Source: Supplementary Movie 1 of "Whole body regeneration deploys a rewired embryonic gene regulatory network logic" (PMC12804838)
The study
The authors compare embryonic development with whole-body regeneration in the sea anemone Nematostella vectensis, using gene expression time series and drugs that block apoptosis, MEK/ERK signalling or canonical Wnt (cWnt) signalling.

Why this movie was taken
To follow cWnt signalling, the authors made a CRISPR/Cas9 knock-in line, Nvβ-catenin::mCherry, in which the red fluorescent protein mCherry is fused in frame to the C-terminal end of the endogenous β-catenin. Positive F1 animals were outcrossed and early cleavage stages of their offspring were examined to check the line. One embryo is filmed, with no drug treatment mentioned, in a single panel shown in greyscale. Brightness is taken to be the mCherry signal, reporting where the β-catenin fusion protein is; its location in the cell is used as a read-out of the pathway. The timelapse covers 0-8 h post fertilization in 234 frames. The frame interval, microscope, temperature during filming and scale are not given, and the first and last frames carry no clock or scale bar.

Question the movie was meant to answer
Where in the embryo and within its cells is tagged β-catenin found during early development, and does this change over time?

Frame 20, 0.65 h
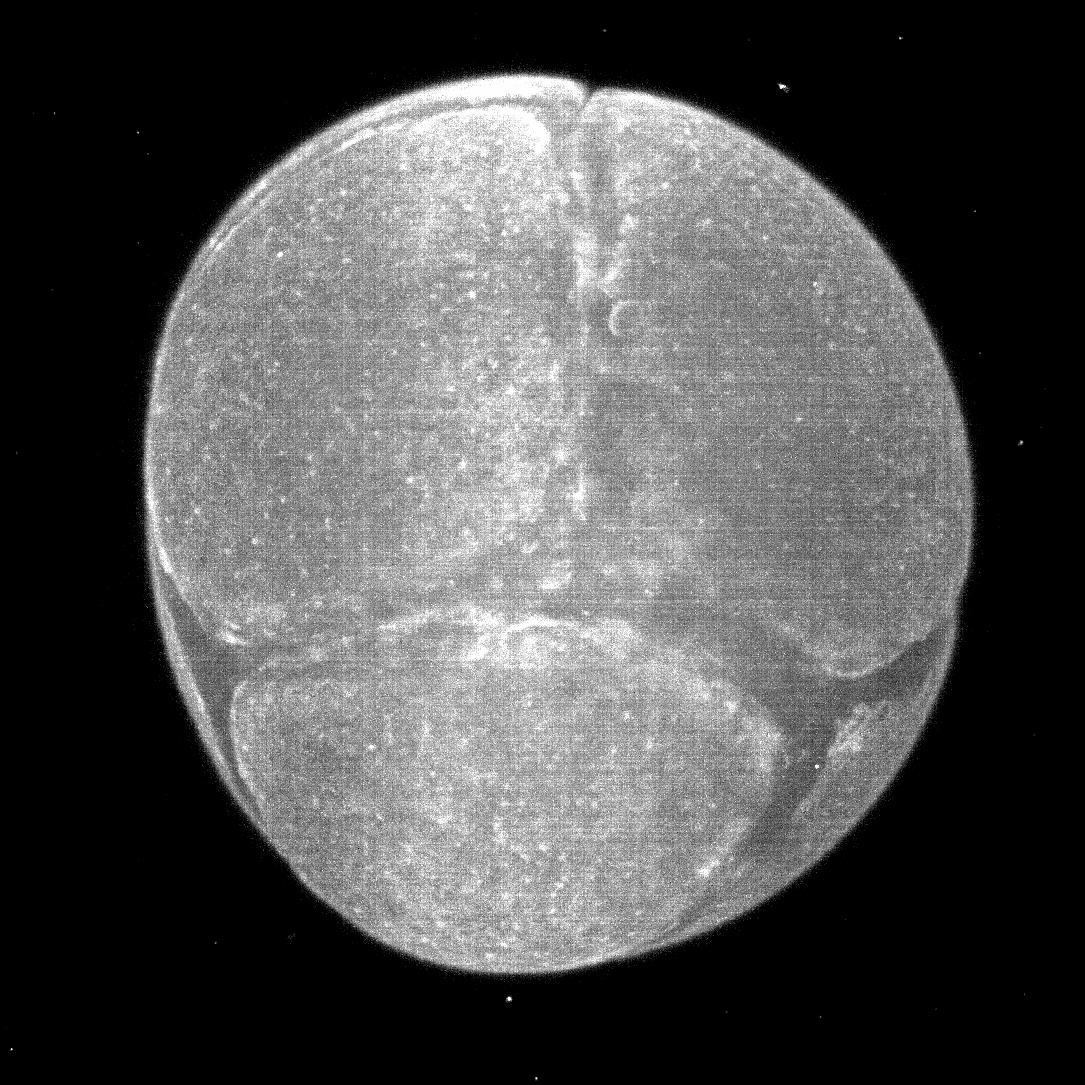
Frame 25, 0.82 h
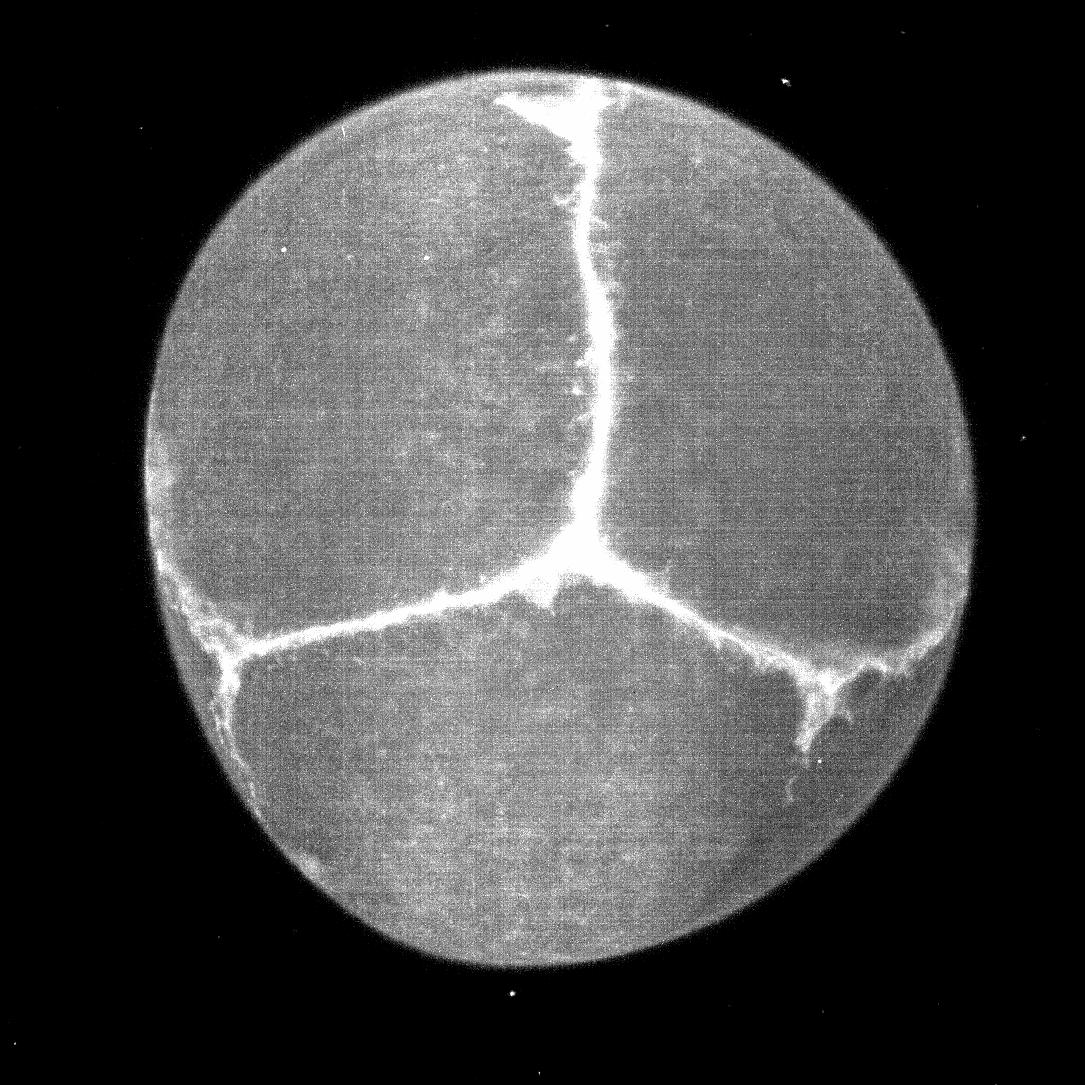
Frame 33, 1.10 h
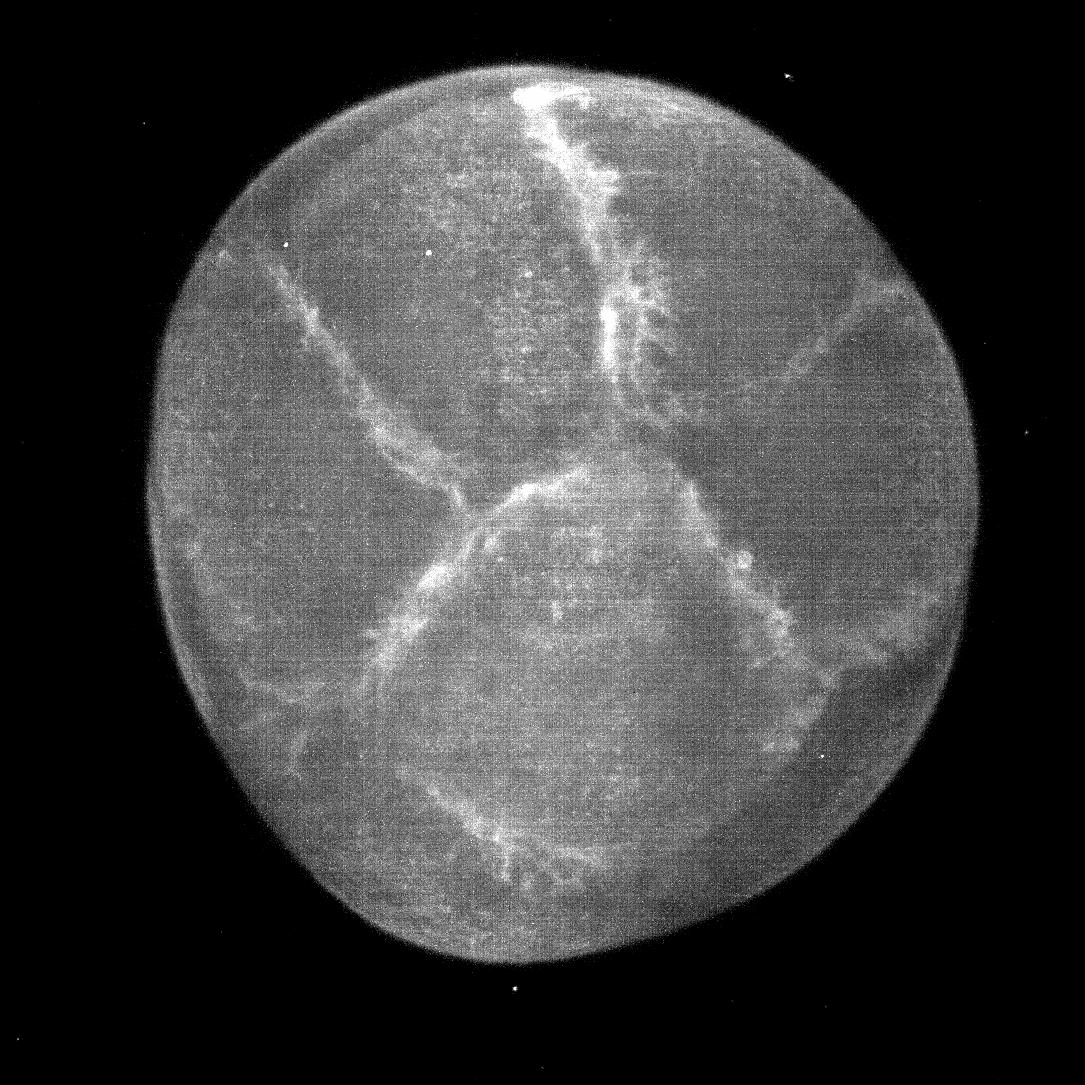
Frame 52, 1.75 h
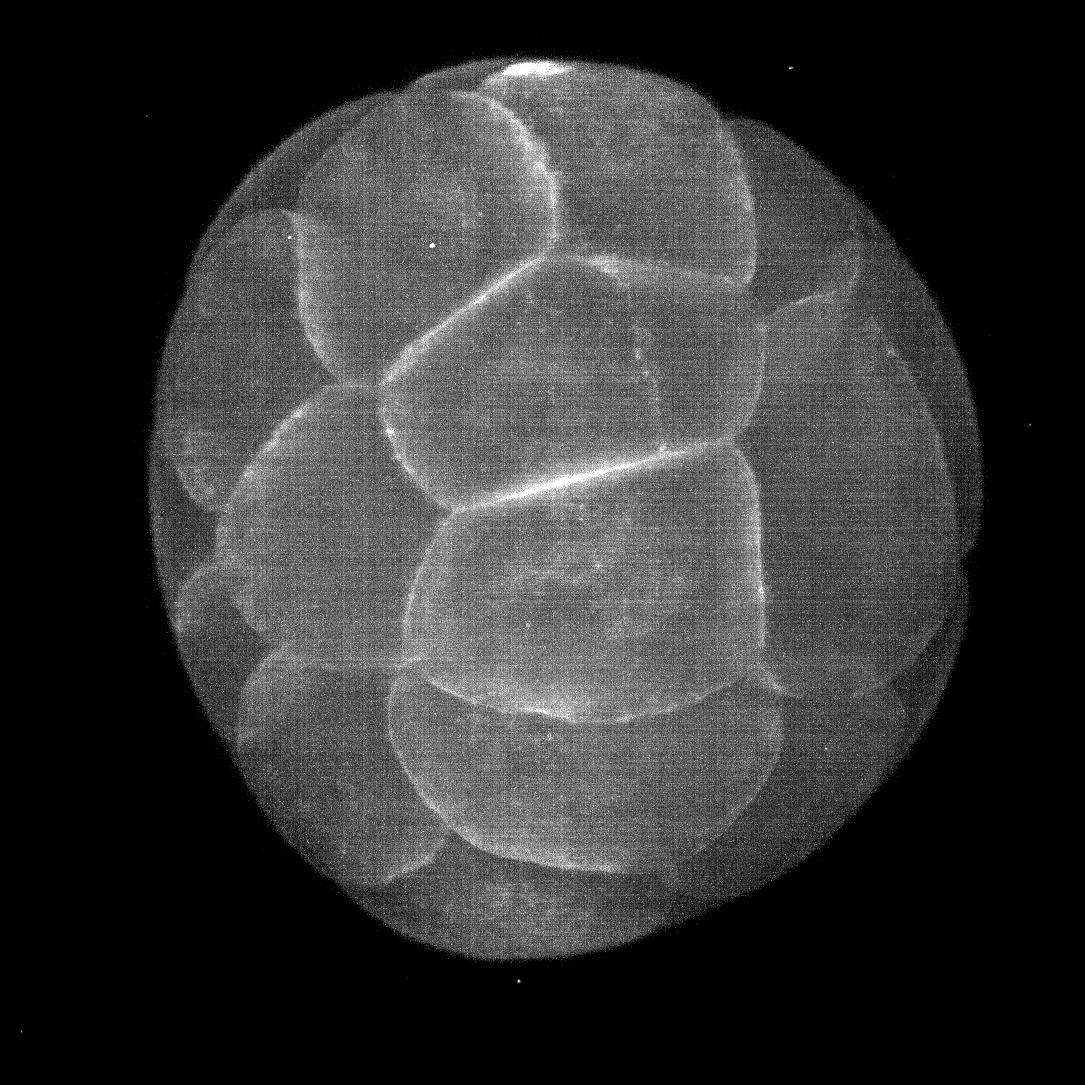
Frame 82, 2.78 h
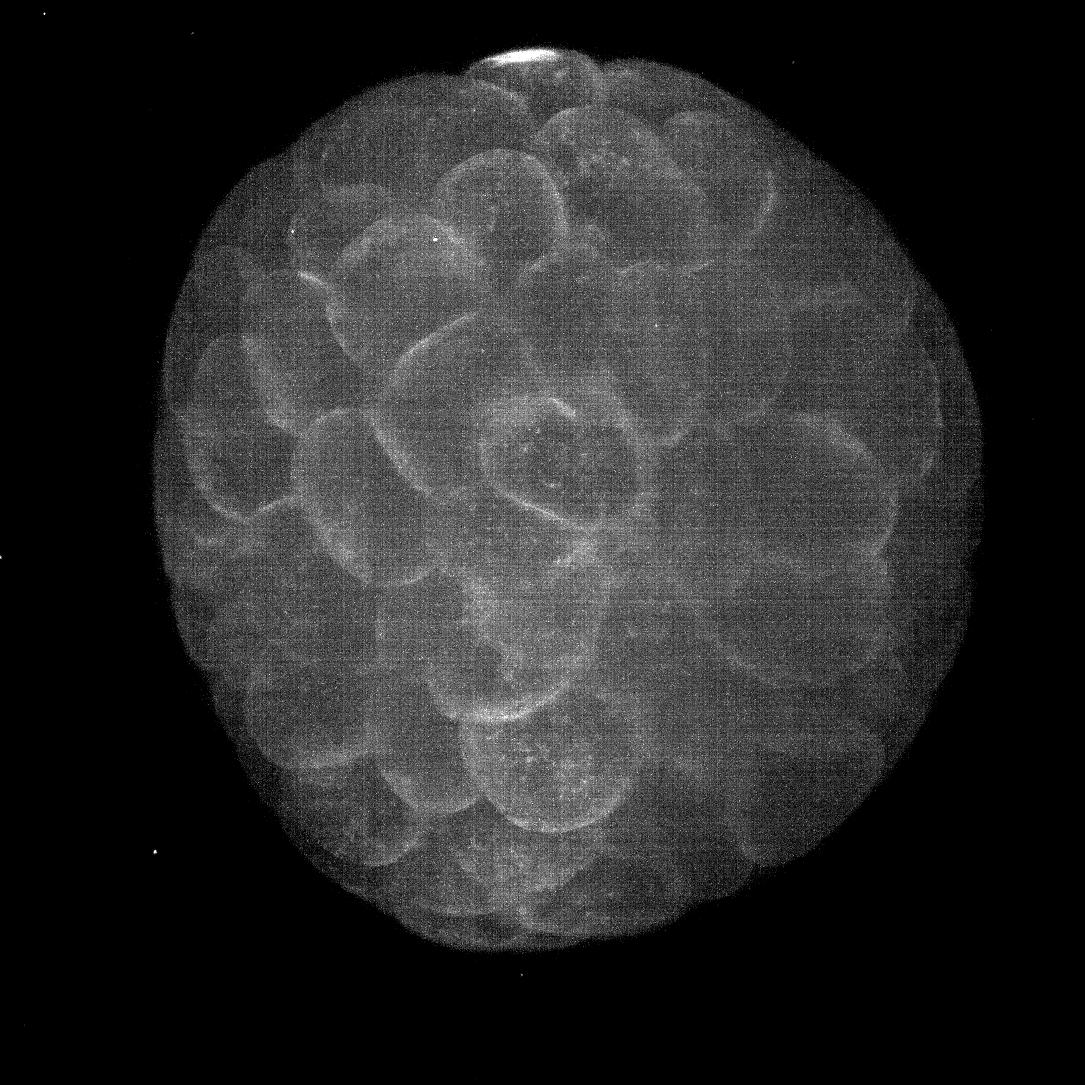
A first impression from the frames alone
A blastomere boundary appears to be undone, and the merged cell then divides along a different line. Seen: a thin boundary at 1.58 h becomes a row of beads at 1.75-1.82 h, while the outer outline bulges as if around one cell. By 2.03 h a new, strong contact lies to one side, and a speck remains inside a daughter where the old line ran. Inference: cytokinesis failed and reversed, leaving two nuclei in shared cytoplasm that were repartitioned one cycle later. Together with the dimple that relaxed earlier, this suggests that early Nematostella cytokinesis can be provisional and self-correcting. It could also seed a cell with abnormal ploidy.

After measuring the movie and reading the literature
Old cell boundary abandoned as new one forms
In one early sea anemone embryo, a stretch of an older boundary between cells thins to a row of dots and is abandoned as a new boundary forms elsewhere, so that the area divides along a different line into two cells that each show one detectable nucleus.

What cannot be tested comes first. The movie has no depth, membrane label or dye, so whether cytoplasm was continuous under the line is unknown, and faint nuclear signal makes counts of nuclei weak.

At about 1.5 h a thin line separates two neighbouring territories in the middle of this one embryo. It is real, and it fades: contrast about 0.3 in frames 44-50, about 0.2 in 52-55, about 0.1 after 56, against 0.00-0.10 in a parallel control, while the contact just below stays at 0.72-0.82 in frames 52-54. It is not lost before division, as the first reader implied: it is still clear in frames 54-55 and drops in frame 56, as a new furrow forms 75 px away. No track joins the two lines. The new furrow is continuous with one in the cell below. In rounded frames 51-54 the outline has no kink at the foot of the line, although it had one of 3-5 px in frames 48 and 50.

The first reader proposed a failed division leaving two nuclei in one cell. That is not supported. The line is the lower end of a contact strong at frames 36-42, which by overlay goes back to the contacts formed at frames 22-24. Each of the two daughters shows one nuclear blob, and the right one later gives two. But one of four cells in that test showed none, so a hidden nucleus remains possible.

A larger example comes one cycle earlier. Between frames 28 and 34, three of four measured stretches of a three-armed contact are erased and one is kept, and one new territory covers the old meeting point. At frames 54-57 one of four measured contacts is lost and three are kept. So erasure occurs in both rounds measured but is not general.

I favour partial early furrows that later furrows do not follow (about 55%). The rival that separate cells slid or tilted in depth, leaving beads of adhesion, stands at about 30%; another beaded contact was followed by one in nearly the same place.

The source paper uses the movie only for nuclear beta-catenin. The nearest paper I opened calls Nematostella cleavage chaotic; a 2001 thesis, known to me by title only, concerns the independence of cytokinesis from nuclear division. What may be new is a live example of a contact erased and the territory re-divided. Membrane and histone labels in 3D, with dye transfer, would decide.

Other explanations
A. Separate cells slid or tilted in depth, about 30%. The true interface lies elsewhere and adhesive beads remain on the surface. FOR: the image looks like a projection; the upper stretch of the old contact lies near x=570, where the new one forms; kink at frames 48 and 50; a top-left contact beads in frames 40-42 (variation 0.54-0.76 against 0.09 at 38) and is followed by a contact in nearly the same place. AGAINST: no kink in rounded frames 51-54, no migrating interface, timing matches furrowing of the cell below. Not excluded.

B. Failure and reversal of the latest cytokinesis, giving a binucleate cell later repartitioned (first reader), about 10%. FOR: outline of one cell. AGAINST: the line predates the latest division; one blob in each of 2 daughters, two surface products. Weak nuclear signal keeps it open.

C. Fusion of two fully separate blastomeres, about 4%. AGAINST: ordinary nuclear number as far as detected.

D. Display, bleaching or splice artefact, about 1%. AGAINST: neighbouring contact stays strong; frame-to-frame differences are smooth across 43-60.

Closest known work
NEAREST OPENED: PMC4476184 calls Nematostella cleavage 'chaotic', asynchronous and unequal between embryos, citing Fritzenwanker 2007, which was not available. Same: irregular early cleavage. Left as new: a live example of a tagged contact being erased and the territory re-divided.

PMC6067901 (opened): an aPKC inhibitor blocks cytokinesis but not the cell cycle in cleaving Nematostella. Differs: drug-induced.

PMC4264334 (opened): live F-actin; cells fully cleaved within 2 min of furrowing. Differs: ordinary divisions, later stage.

PMC11903683 (opened): live sfGFP-beta-catenin from early cleavage; no contact loss in passages read; movies not available.

PMC7349700 (opened): failed and unilateral furrows in Dictyostelium, mention of unilateral furrows in the cnidarian Aequorea. Different system.

PMC5552035 (opened): only its reference list matters, naming Wilcox 2001, a thesis titled 'independence of cytokinesis from karyokinesis' in Nematostella. Not read; it may already contain this.

PMC9910423 (opened): endogenous tagging; nothing relevant in passages returned.

Ragkousi 2017 (contact oscillations with the cell cycle): seen only as a reference in a check, not read.

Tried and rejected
Mitotic-cloud position inside the merged outline: two normalisations, first gave x=587-651, then was captured by the cell edge; inconclusive, so not support. Third nuclear spot at (655,300): becomes a contact. Beading as proof of dissolution: rejected. Bleaching: rejected. Fixed strips fail on moving contacts: upper-left contact reads 0.03-0.04 in frames 53-54 although visible, and new left edge reads 0.05 at 34; neither is used. Outline test does not reliably find true vertices in compacted frames 56-64, so only rounded frames count. Eleventh search refused.

